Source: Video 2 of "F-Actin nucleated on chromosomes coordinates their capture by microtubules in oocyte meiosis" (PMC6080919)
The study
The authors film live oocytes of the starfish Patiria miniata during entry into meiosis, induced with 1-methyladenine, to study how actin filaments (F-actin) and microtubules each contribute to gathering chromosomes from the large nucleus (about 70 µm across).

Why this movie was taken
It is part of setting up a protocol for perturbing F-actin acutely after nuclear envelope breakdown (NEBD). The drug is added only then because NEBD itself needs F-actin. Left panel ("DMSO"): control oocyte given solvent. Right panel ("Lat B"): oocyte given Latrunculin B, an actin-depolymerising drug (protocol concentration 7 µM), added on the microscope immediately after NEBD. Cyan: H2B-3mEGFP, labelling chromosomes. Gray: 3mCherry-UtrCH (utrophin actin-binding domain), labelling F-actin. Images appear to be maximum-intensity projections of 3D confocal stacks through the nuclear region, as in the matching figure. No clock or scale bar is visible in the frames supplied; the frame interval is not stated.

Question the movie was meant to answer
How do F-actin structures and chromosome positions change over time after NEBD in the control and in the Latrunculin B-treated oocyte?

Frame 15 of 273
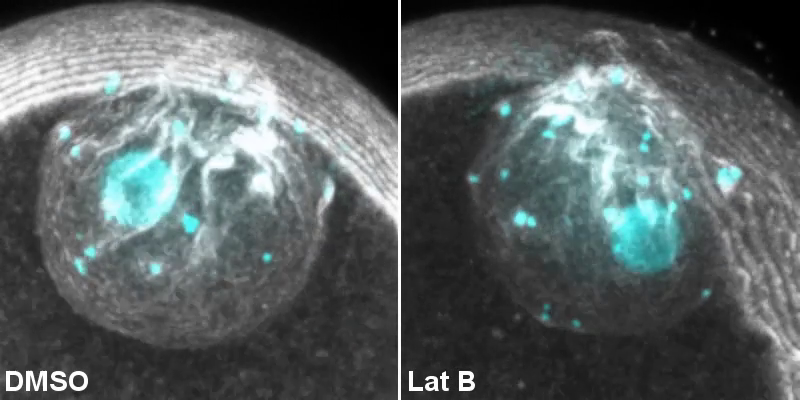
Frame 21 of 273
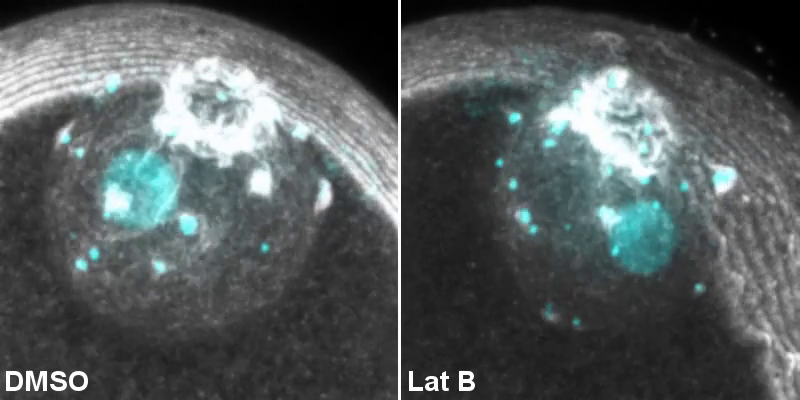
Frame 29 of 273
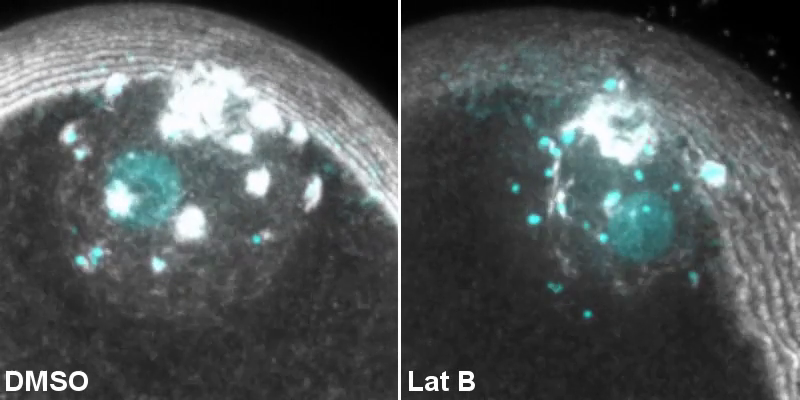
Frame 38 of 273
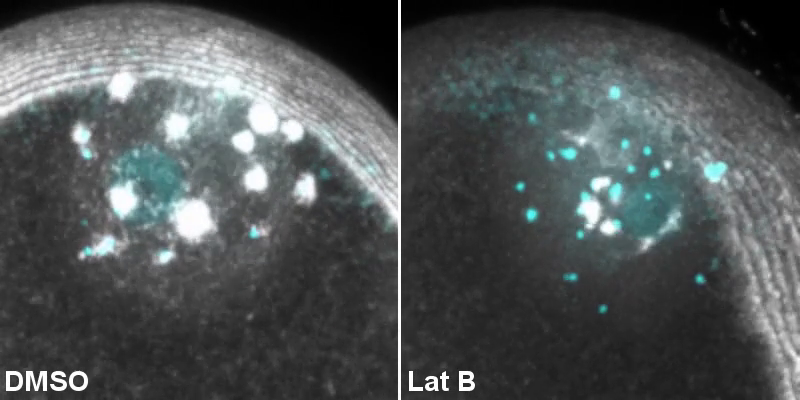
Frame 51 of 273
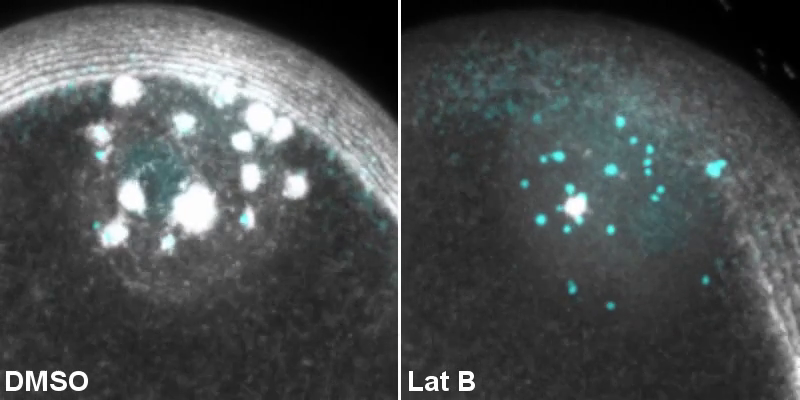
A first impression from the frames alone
H2B-positive speckles appear under the cortex and form a much wider band where cortical F-actin is lost. In the Lat B oocyte, fine H2B speckles appear beneath one flank around frames 15-24, form a broad cloud by about 38-66, then fade slowly. The control has only a thin line of speckles along the inner edge of its cortical F-actin. The notes do not explain this. After NEBD, free H2B may bind a class of granule or vesicle; histone binding to lipid droplets is known in other embryos. Cortical F-actin may normally confine those carriers to a thin layer or exclude them. Green autofluorescence of granules that move when the cortex collapses is an alternative.

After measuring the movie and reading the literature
Histone speckles under the cortex occur without Latrunculin
After the egg's nucleus opens, signal from a tagged histone lights up tiny specks in a layer under the cell surface, and this was seen in all three control eggs with that region in view as well as in three eggs whose actin was being dissolved.

Not testable with this material: whether the speckles are histone, what carries them, and whether a matched DMSO view would be equally wide. There is no uninjected oocyte, free GFP, granule dye or matched angle.

When the large nucleus of a starfish oocyte opens, tagged histone not bound to chromosomes escapes. In Video 2 fine speckles then light up below the cell surface. The first reader proposed that cortical F-actin normally confines their carriers.

The speckles are real: on the Lat B left flank they rise from about frame 18, peak near frame 60 and fade. They are not specific to Lat B. All three DMSO oocytes with the cortex in view have them (Video 2, Video 3, Fig. S3A), as do all three Lat B oocytes.

Actin loss does not explain their onset. On the Lat B left flank actin falls at frames 27-28 throughout, but speckles reach half height at frames 17, 27 and 53 going outward; only one of three sectors coincides. The DMSO left flank shows the same order, frames 32 and 37. The Lat B right flank loses its actin yet gains almost no speckles, which also means the spread is not symmetric. In Fig. S3A a DMSO oocyte has a broad patch with cortical F-actin present, and a Lat B oocyte has its band while the cortex is still bright.

Several measurements favour some actin effect. The Video 2 Lat B band is about 1.4 times wider (13-17 against 9-14 µm) and two of three sectors are brighter than any DMSO sector, although the deep limit is the same. Video 3 Lat B has more and longer-lasting signal, though it was already higher at 00:30, before Lat B acts, and the views differ. The cyan-only panels of Fig. 2B are fainter in DMSO, so gray masking is not the whole reason; the merge is additive with headroom. Projection matters too: cortex from successive planes is smeared into steps about 15-20 µm wide. A modest effect of actin on brightness or spread stays open.

The likeliest reading, inferred, is that released H2B-3mEGFP associates with existing subcortical granules. Static autofluorescence is disfavoured because signal starts near zero and rises in order.

The source pictures the speckles (Figs. 2B, S3A) but the text read does not mention them. The nearest paper opened describes histone storage on Drosophila lipid droplets. What remains new is the starfish setting, timing and location. The actin-confinement claim is not supported; histone uptake is a modest lead.

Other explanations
1. Cortical F-actin confines or excludes the carriers (first reader). For: wider, brighter band in Video 2 Lat B, more signal in Video 3 Lat B, 1 of 3 sectors coincident with actin loss. Against: same deep limit, 2 of 3 sectors not coincident, one flank that loses actin without speckles, broad DMSO patch in S3A. About 15% as main cause, perhaps 35% as a modest modifier of brightness, spread or persistence.
2. Autofluorescent granules moved by cortex collapse. Against: signal starts near zero and rises in order away from the nucleus, in DMSO too. No uninjected oocyte. About 8%.
3. GFP tag or degraded fusion protein, not histone. Untestable here. About 20%.
4. Pure display masking in the DMSO panel. Against: additive merge with headroom and the cyan-only Fig. 2B panels. A contributor to the visual impression only.
5. Codec noise. Against: persists over 200 frames, and is in a second movie and in still figures. Under 2%.

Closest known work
Nearest opened: PMC6089599 (passages): Drosophila embryo H2A, H2B and H2Av are bound to lipid droplets through Jabba; it also cites citrullinated H3 on droplets in mouse oocytes and H2A/H2B in human cell lines. Same: histone outside the nucleus on small cytoplasmic bodies. Differs, and left as new: starfish, appearance after NEBD, subcortical layer, outward order of onset, carrier unknown. PMC5788506 (passages): same laboratory, starfish, H2B-3mEGFP, Latrunculin A; returned passages do not mention cortical speckles; its figures were not viewed. PMC3491588 (abstract only): histones on lipid droplets. PMC6080919 is the source. Five searches of open-access titles and abstracts returned no starfish report.

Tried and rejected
A first speckle score (band-pass with chromosome exclusion) was contaminated by chromosomes and haze (DMSO left 'peak' at f5, at chromosome depth) and replaced by fixed-depth sectors. The Video 3 score uses a similar filter, so its early values may carry the same contamination. Angular onset was unusable over the nucleus, where haze passes threshold at f1; its outer bins agree with outward order (DMSO f29 then f35, Lat B f15 then f44). Sectors near the nucleus with half-rise at f1 and DMSO actin 'half-loss' frames (partial dimming) were not used. A lighten-type merge was tested and rejected.

